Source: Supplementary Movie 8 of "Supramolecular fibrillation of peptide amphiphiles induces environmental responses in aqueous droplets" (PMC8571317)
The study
The authors work with a synthetic, cell-free system. Water droplets in dodecane oil, stabilised with the surfactant Span 80, hold a peptide precursor (PC8). Octanal (T8), added to the emulsion on the slide, can react with it to give a negatively charged amphiphile, PC8T8, designed to self-assemble. They test what this reaction does inside droplets and to their surroundings.

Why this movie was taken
It is one of a set using fluorescent dyes of different charge; here the dye is Hoechst, which is positively charged. Epifluorescence: blue is Hoechst (10 µM, given relative to the water phase, but described as an external dye); green is Thioflavin T (5 µM), whose emission rises with peptide β-sheet assemblies. There is no DNA target and there are no cells. One merged two-colour panel, no printed clock; stated playback is 60 times real time, but the frame interval is uncertain. Scale bar 50 µm.

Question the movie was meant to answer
After octanal is added, where are the Hoechst and Thioflavin T signals over time, and do the droplets themselves change?

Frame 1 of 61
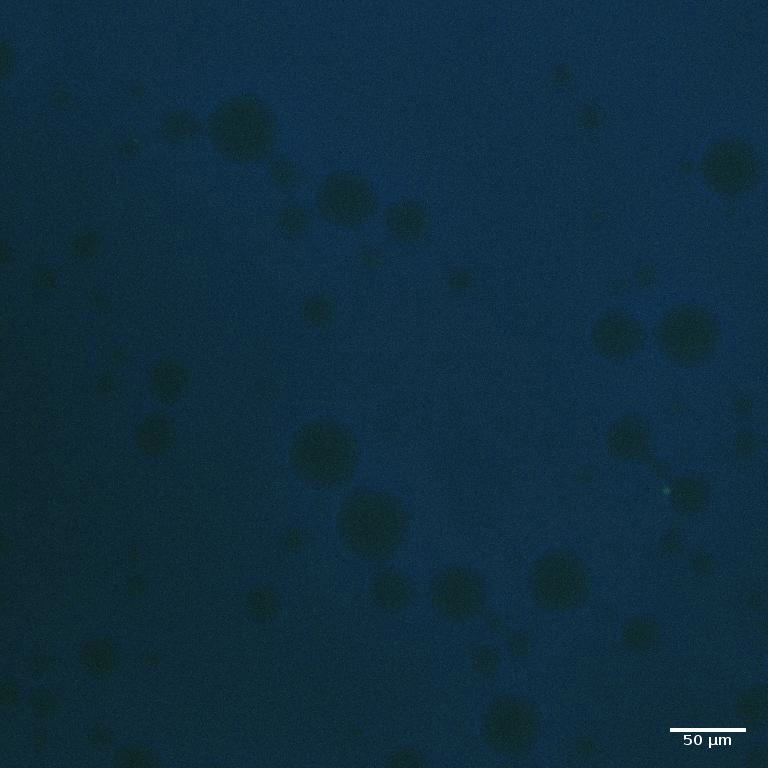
These are water droplets in dodecane, the largest about 45 µm across, each walled by a Span 80 film and designed to carry the precursor PC8. Octanal is oil-soluble, so it should reach PC8 through the oil and react at or just inside the interface. The product, PC8T8, pairs a hydrophobic tail with a negatively charged peptide, so it should both sit at the interface and stack into β-sheet assemblies. Thioflavin T reports those assemblies because binding restricts its rotation and makes it emit. Hoechst, with no DNA to bind, serves as a positively charged cargo: the experiment asks whether the new anionic material draws it out of the surroundings and whether making that material alters the droplets.

At this point the droplets appear to be before substantial assembly. Their interiors give only weak, diffuse Thioflavin T-channel signal, with no bright rims or fibres, and they are round and mostly separate. Hoechst signal is higher in the surrounding oil than in the droplets, fitting an external dye, probably held by surfactant. However, Hoechst is dim in water and brighter in less polar settings, so this contrast does not measure concentration. One bright speck beside a droplet may be an early aggregate or a dye particle.

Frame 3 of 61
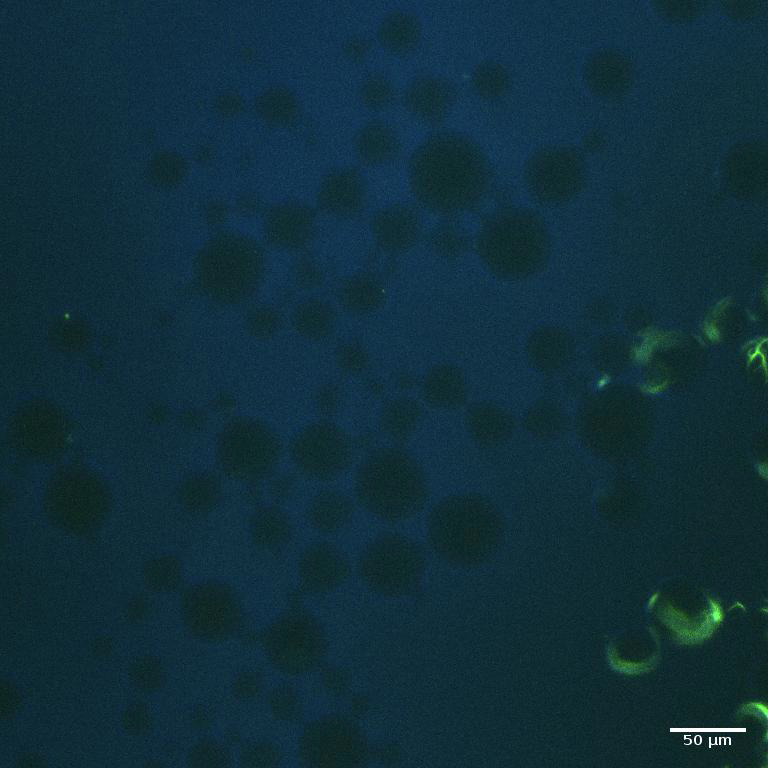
PC8T8 assembly has started, and it starts on one flank of the population. Droplets there that were dark one frame earlier now carry bright Thioflavin T crescents, with thread-like assemblies beside them; a neighbouring pair can be followed through the switch, so this is new assembly rather than bright droplets drifting in. Most other droplets remain dark and round, as expected if an octanal front is arriving from that side. Caps instead of complete rims suggest that product forms where octanal arrives, or is swept to one pole by interfacial flow; droplets near the front move faster than distant ones, which suits Marangoni flow but also bulk flow from the addition.

Hoechst is fainter in the oil around the reacting droplets and appears along some crescent edges. This fits capture by the anionic assemblies, though incoming octanal diluting the dye could also dim the oil. The wholesale change of droplets after the first frame reflects flow or a shifted field.

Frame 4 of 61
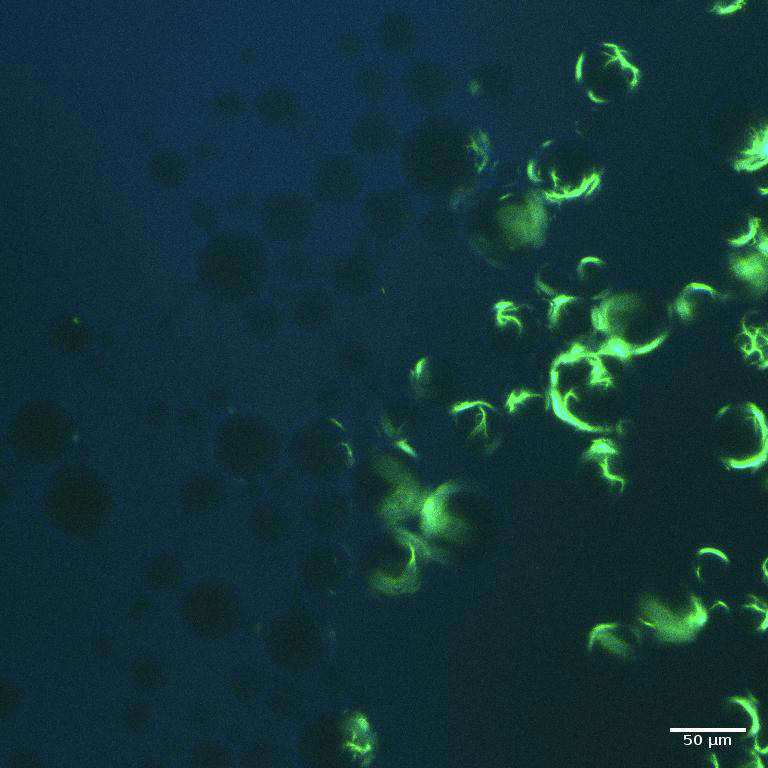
The assembly front has swept through roughly another 150 µm of emulsion in one interval, so about half the field has now switched to PC8T8. Several droplets that were dark a frame ago can be followed through a shared drift and now carry Thioflavin T crescents, broad hazy patches or branched threads. Beyond the front, droplets stay dark and round, as expected if octanal supply sets the timing.

Along the leading edge, several droplets light first on the flank facing the reacted zone, which supports product forming where octanal arrives. Farther back, caps point in various directions, and one large droplet that moved more than its neighbours is brightest on its far side, so interfacial flow probably redistributes material. Threads follow the wall or lie within the droplet outline; the haze may be assembly film seen face-on or out of focus.

The Hoechst-poor oil has spread with the front, but the slight Hoechst tint on the brightest caps cannot yet separate capture from dilution. Droplet size shows no clear change.

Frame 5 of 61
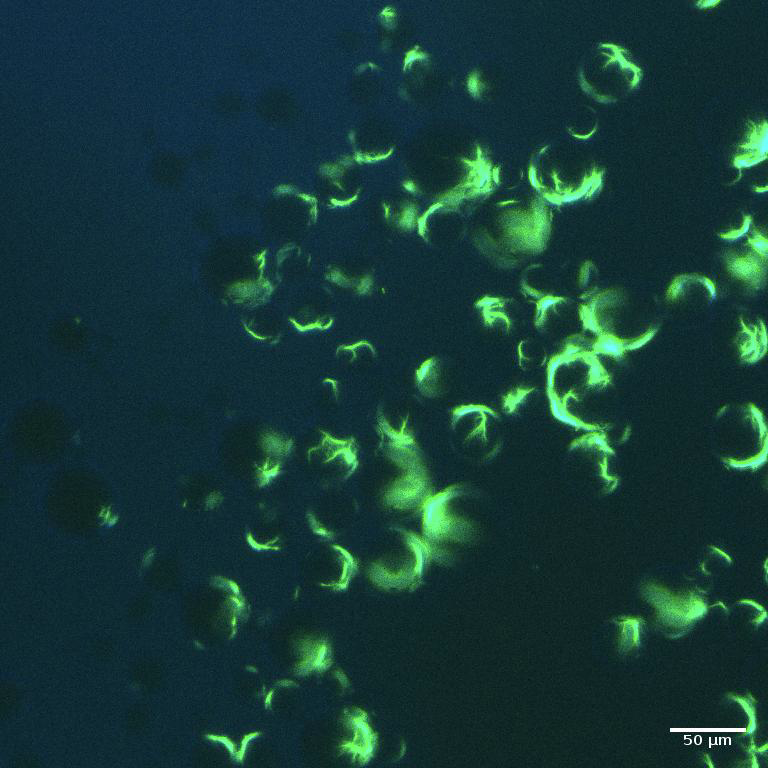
The octanal front has advanced roughly another 100 µm, and most droplets across the field now carry PC8T8 assemblies; only those farthest from the source remain dark. Because droplets at the front barely moved this time, the order is easier to read: several light first on the flank facing the reacted zone, including one far droplet with only a small Thioflavin T tuft there. Others acquire caps on different sides, so supply direction is not the whole story; flow or local nucleation probably contributes.

Behind the front, assemblies are growing. One large droplet's faint side threads have become a dense tuft, and another's thin wall arcs are now branched strands. Established caps and threads largely keep their form, suggesting cohesive fibre bundles.

Hoechst is more evident on the thickest rim, which favours capture, although Thioflavin T bleed-through is possible. Oil also dims around still-dark droplets, so local capture alone may not explain it; dilution remains plausible. Droplet size shows no clear change.

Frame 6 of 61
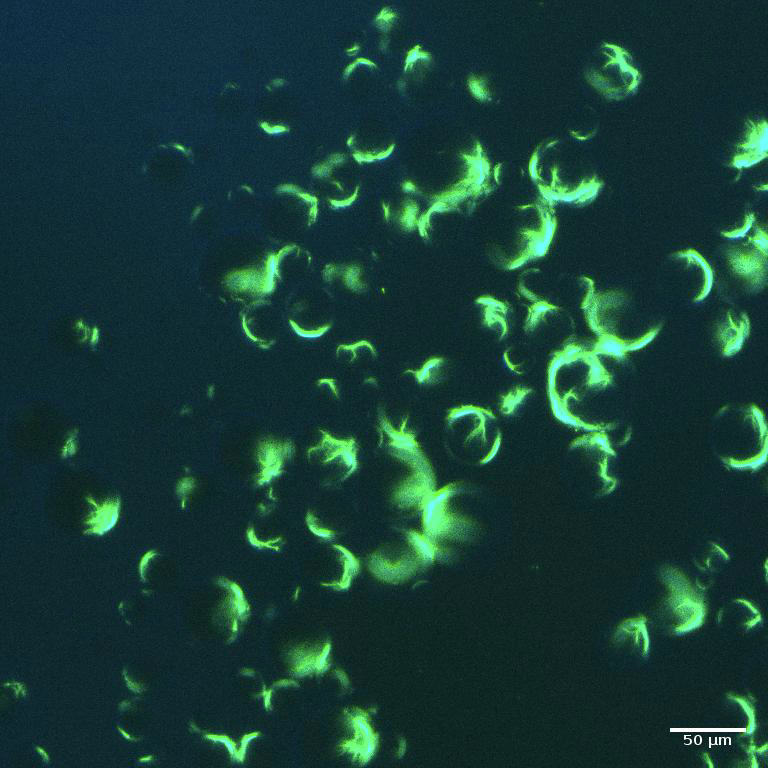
PC8T8 assembly has now reached the far side of the field, so few visible droplets remain unreacted. Two large, previously slow droplets show the sequence: one turns its small Thioflavin T tuft into a dense, spiky brush, while its dark neighbour gains a tuft, both on the flank facing the octanal source. Other newly switched droplets carry caps on their upper, lower or even far sides, so local nucleation or flow must also set position.

Behind the front, some assemblies reorient. One droplet's upper arc now lies along its side, and a broad hazy patch has become a sharp lateral cap, probably as droplets or their interfacial films rotate. Another droplet adds a second wall arc opposite its branched strand. The largest joined assemblies barely move, perhaps because fibres hold them together.

Oil Hoechst keeps falling, remaining highest in the far corner, while thick assemblies keep their Hoechst tint. This fits capture, but dilution and bleed-through remain possible. Droplet size still shows no clear change.

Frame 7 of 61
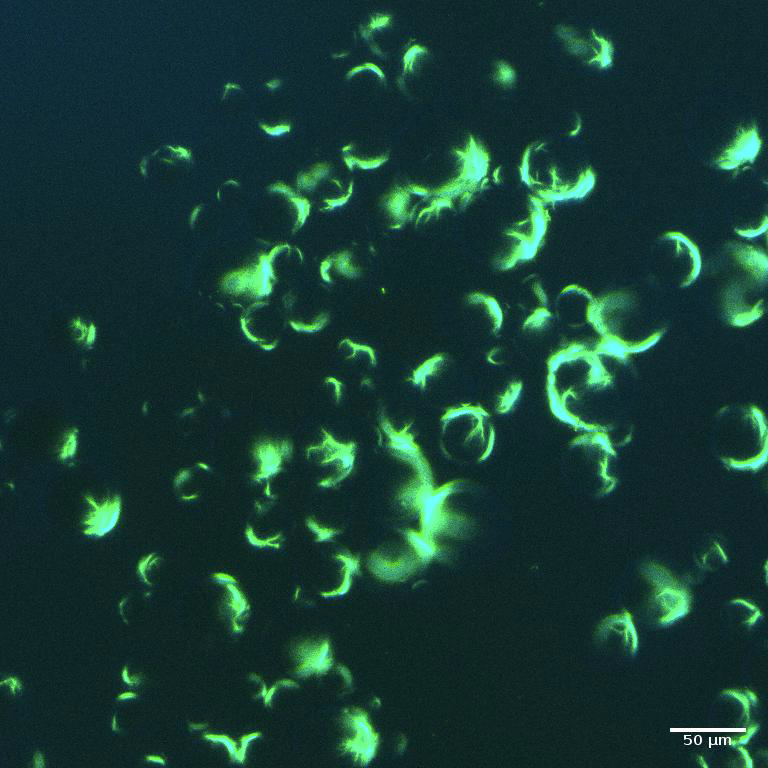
With octanal apparently delivered across the field, the system shifts from recruiting new droplets to reworking existing PC8T8. Few droplets switch on; instead, several caps turn or change form within one interval. One hazy tuft becomes a smooth crescent, and a branched ring at the upper edge of the field becomes a compact tuft with an out-of-focus patch. Such abrupt changes probably reflect droplets rolling and showing their caps from another side, more than fibres dissolving and regrowing.

Some growth seems to continue: one crescent carries a clearer thread projecting inward, and a small droplet against the large joined assembly now has an arc over its top, though rotation could also expose these. The joined assemblies again hold their form while free droplets drift by up to roughly 10 µm, supporting mechanical linkage by fibres.

Oil Hoechst falls further, persisting mainly in the far upper corner, while Hoechst on the large joined assemblies rises by roughly 10-20% with their Thioflavin T almost unchanged. Constant bleed-through would rise only with Thioflavin T, so the fibres are probably taking up dye, although bound Hoechst simply becoming brighter could add to it. Droplet size shows no clear change.

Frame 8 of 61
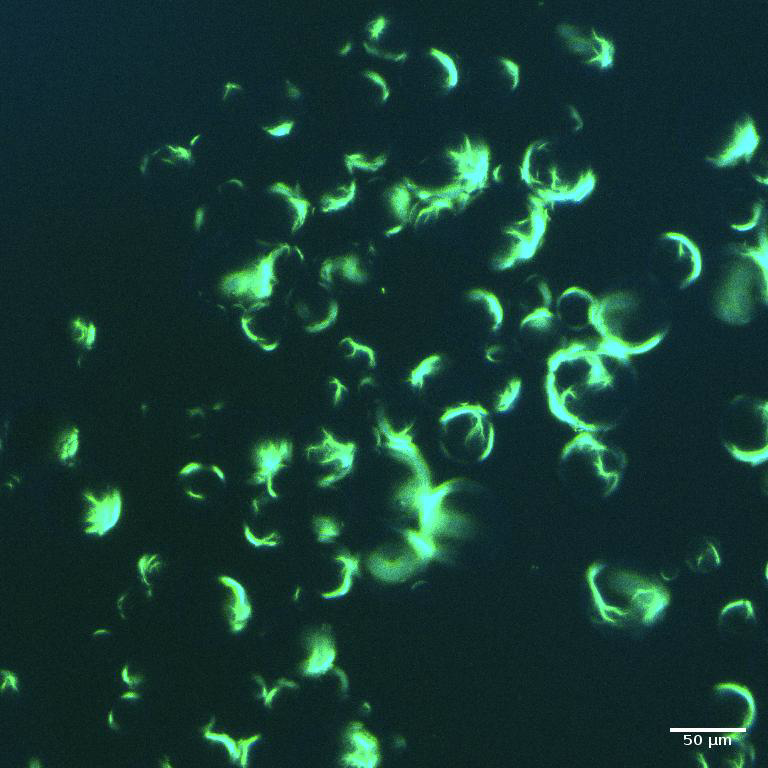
Reworking of PC8T8 still dominates over new assembly: free droplets roll and drift while the fibre-linked cluster keeps its shape. At the upper edge of the field, one top arc has swung to its droplet's side and a diffuse patch has become a crisp crescent, as expected if a stiff cap is carried around with its droplet or interface. A nearby crescent-bearing droplet seems to have drifted about 20 µm.

Below the joined cluster, a faint wall now encloses the zigzag strand, showing that PC8T8 fibres extend across the droplet's projected interior; the thin wall signal could be new assembly or simply better focus. At lower right, a capped droplet and its hazy neighbour, separate one frame earlier, become one compact body about 55 µm across with both sets of fibres around a single dark space. This is probably the first coalescence, though the wall is too faint to follow all the way round, so close contact with rotation remains possible.

Oil Hoechst falls by another 10-15% on the far side while Hoechst on the assemblies rises by about 10% at steady Thioflavin T. That favours continued capture over constant bleed-through. Other trackable droplets show no clear size change.

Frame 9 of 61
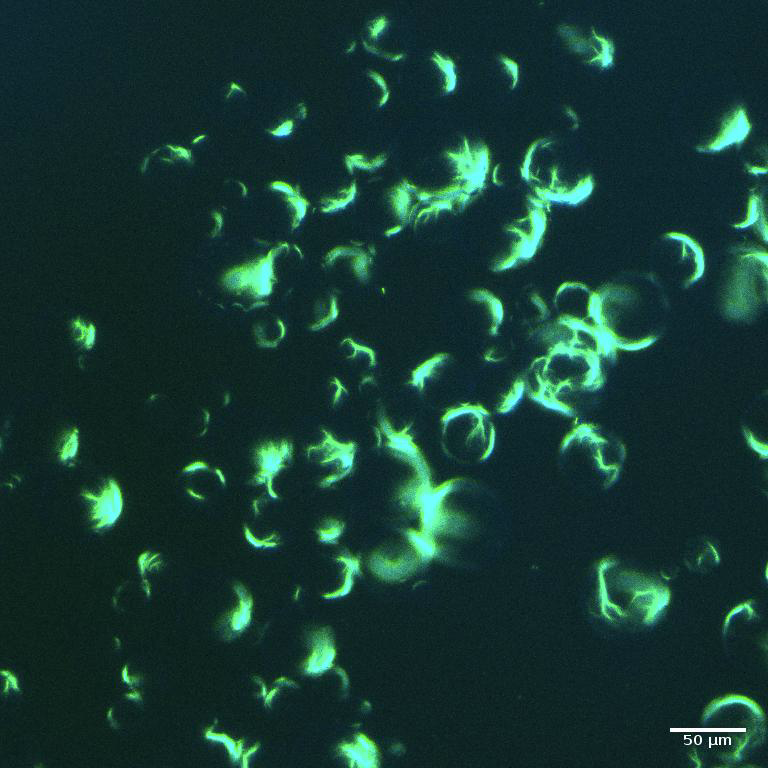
The fibre-linked cluster abruptly rearranges, so linkage by PC8T8 does not keep it rigid. Its large lower member had a broad, smooth Thioflavin T arc with inward tufts. Within one interval this gives way to a scalloped, branched network around a smaller dark space, with a separate thick strand above still meeting the upper droplet. The small capped neighbour is no longer distinct, leaving a hazy patch there, while the droplet below shifts about 5 µm toward the cluster. Coalescence followed by buckling of the fibre-bearing interface could explain this, but the droplet may simply have rolled, exposing its inner network face-on; no continuous outline settles whether it fused or shrank.

The upper droplet keeps its cap, and most brushes and caps elsewhere hold their form, so this is a local mechanical event. The joined lower-right body keeps its shape, and a faint rounded wall now runs around both sets of fibres, which strengthens the case that it fused.

Hoechst on the assemblies rises by nearly another 10% at steady Thioflavin T, including on parts that did not move, so fibres still seem to gain dye. Oil Hoechst drops further on the far side and changes little near the octanal source.

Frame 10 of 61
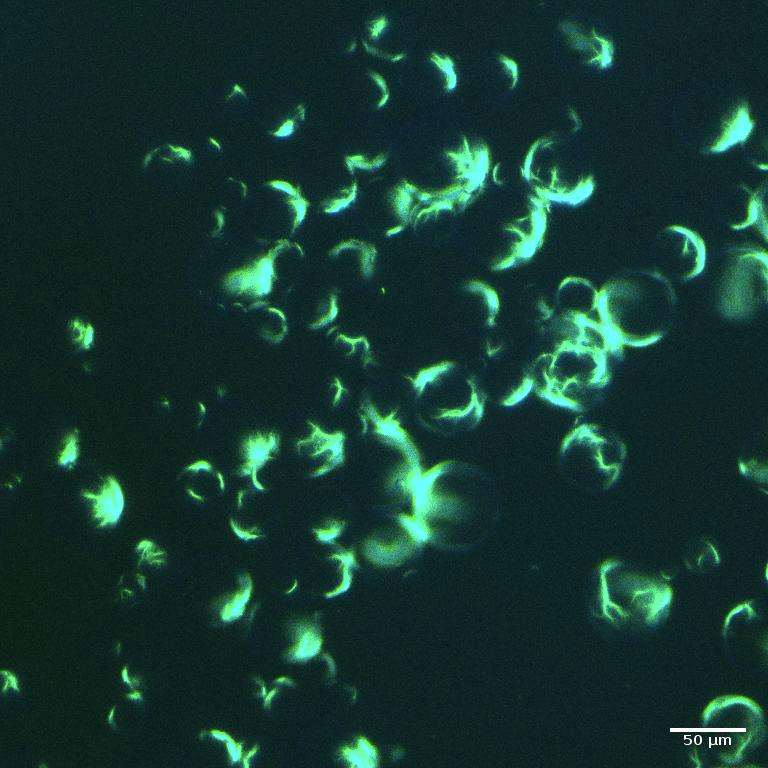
Two PC8T8-bearing droplets have probably coalesced, the clearest change in droplet size so far. Above the hazy central assembly, a droplet about 35 µm across had a Thioflavin T top arc and an inward tuft, beside a separately capped neighbour. One faint outline about 45 µm across now encloses the neighbour's largely unchanged cap on one side and a branched strand on the other. Two similar droplets joining would give about this diameter, although the neighbour's wall was not visible beforehand and overlap remains possible. Partial fibre caps probably leave bare interface where Span 80 films can meet and rupture; surface tension then rounds the water while stiff bundles are carried along or bent.

The cluster rearranged last frame keeps its scalloped network, so that change was lasting, and coalescence there becomes more plausible. Its large upper neighbour and the central assembly's large droplet now show fuller thin walls, from better focus or more interfacial PC8T8. Hoechst on the assemblies gains a few per cent more while Thioflavin T does not rise, and oil signal falls by about 5-10%. About half of the starting oil signal still remains, so the transfer is incomplete.

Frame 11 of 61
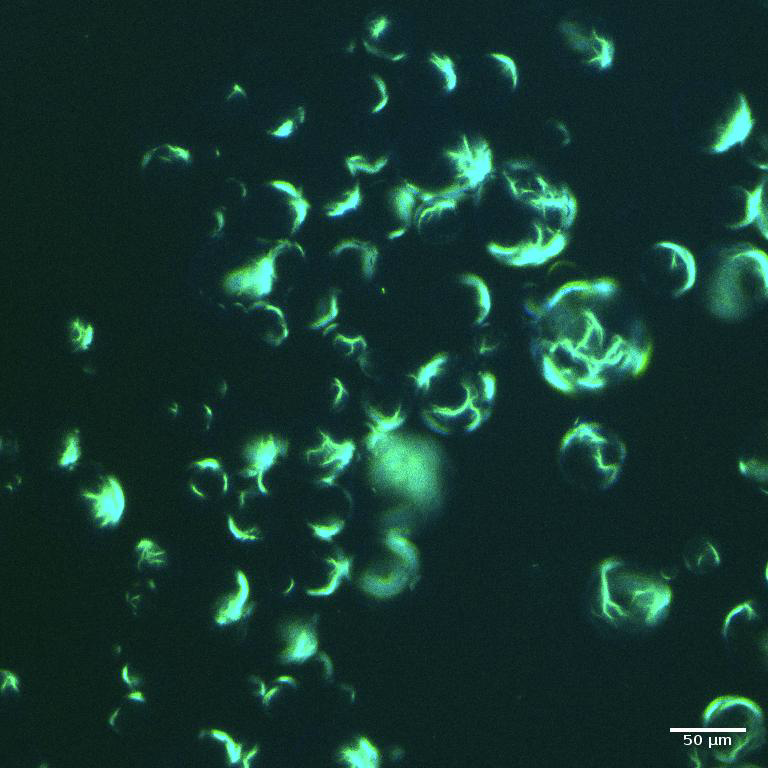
The fibre-linked cluster has collapsed into one rounded body about 70-75 µm across, the strongest evidence yet that PC8T8-bearing droplets coalesce. Its two large members, each about 50 µm, and the small ringed droplet no longer have separate walls; their combined volume predicts roughly 65 µm, so an additional neighbour, flattening or motion blur may account for the excess. Caps now sit around its edge while branched bundles cross the interior, as expected if water fuses and rounds within one interval but cohesive fibres survive and are carried into the new droplet.

Just above, two touching capped droplets have likewise become one outline about 60-65 µm across, with a thick lower cap and an upper network, probably another fusion. The droplet formed last frame keeps its outline while its strand shifts, supporting that earlier reading. The central assembly also breaks its arrangement, leaving defocused bodies, so fusion and rolling cannot be separated there. Hoechst stays on the fibres through these fusions, and oil Hoechst falls by another 5-10%.

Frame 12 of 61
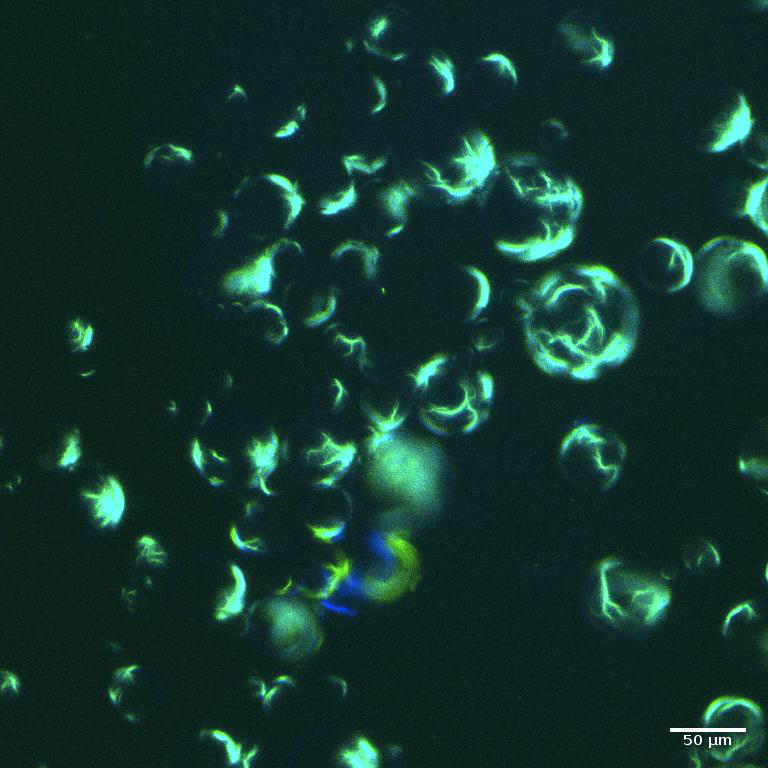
PC8T8-bearing droplets keep merging. The large fused body has relaxed into a clean circle about 76 µm across, with a nearly continuous thin wall, peripheral caps and its central branched bundle intact, so surface tension has rounded the water while the fibre network survives. Because it is still this large when sharp, motion blur does not explain the excess volume; another partner or flattening remains possible.

Above it, a spiky brush droplet has probably absorbed its small capped neighbour, whose arc now continues as a thick strand cupped beneath the brush.

In the lower central group, one rearrangement was apparently caught between sequential exposures: Thioflavin T keeps the previous layout while Hoechst lies in displaced patches. This is movement, probably a merger, and not dye separating from fibres. It also shows that such steps are much faster than the frame interval. Since the front crossed the field, Hoechst relative to Thioflavin T has risen by roughly half on assemblies throughout it, which constant bleed-through cannot produce. Oil Hoechst now falls only slowly.

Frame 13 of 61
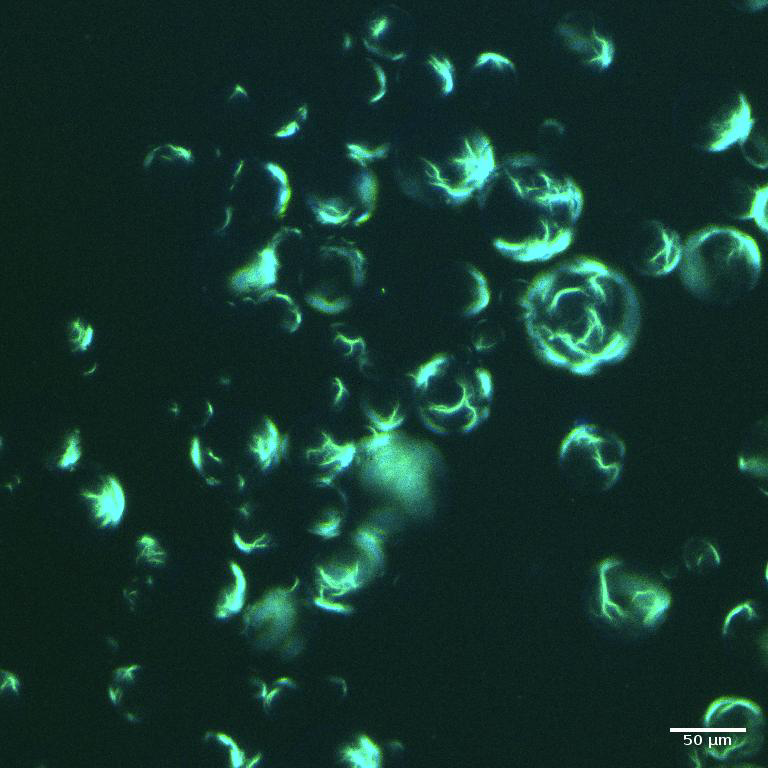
Coalescence now spreads to smaller PC8T8-bearing droplets left of the large brush. Two neighbouring pairs of caps draw together: in the upper pair, the right-hand arc moves roughly 20 µm and now bounds the same dark space as its partner's cap. In the lower pair, an arc and a cap come to lie opposite each other on one faint ring about 40-45 µm across. Both are probable fusions, with stiff fibre caps carried around as the water rounds, although close packing or overlap is possible because the earlier walls were faint.

In the lower central group, Thioflavin T now matches the layout Hoechst showed last frame. This confirms that their mismatch was movement between exposures, and that the dyes stayed together. Toward the right edge, one droplet rolls so its crescent becomes branched strands seen more face-on, while its larger neighbour drifts about 10 µm into contact without visibly fusing.

The 76 µm body keeps its size and central bundle, so that fused state is stable over this interval. Oil Hoechst barely changes.

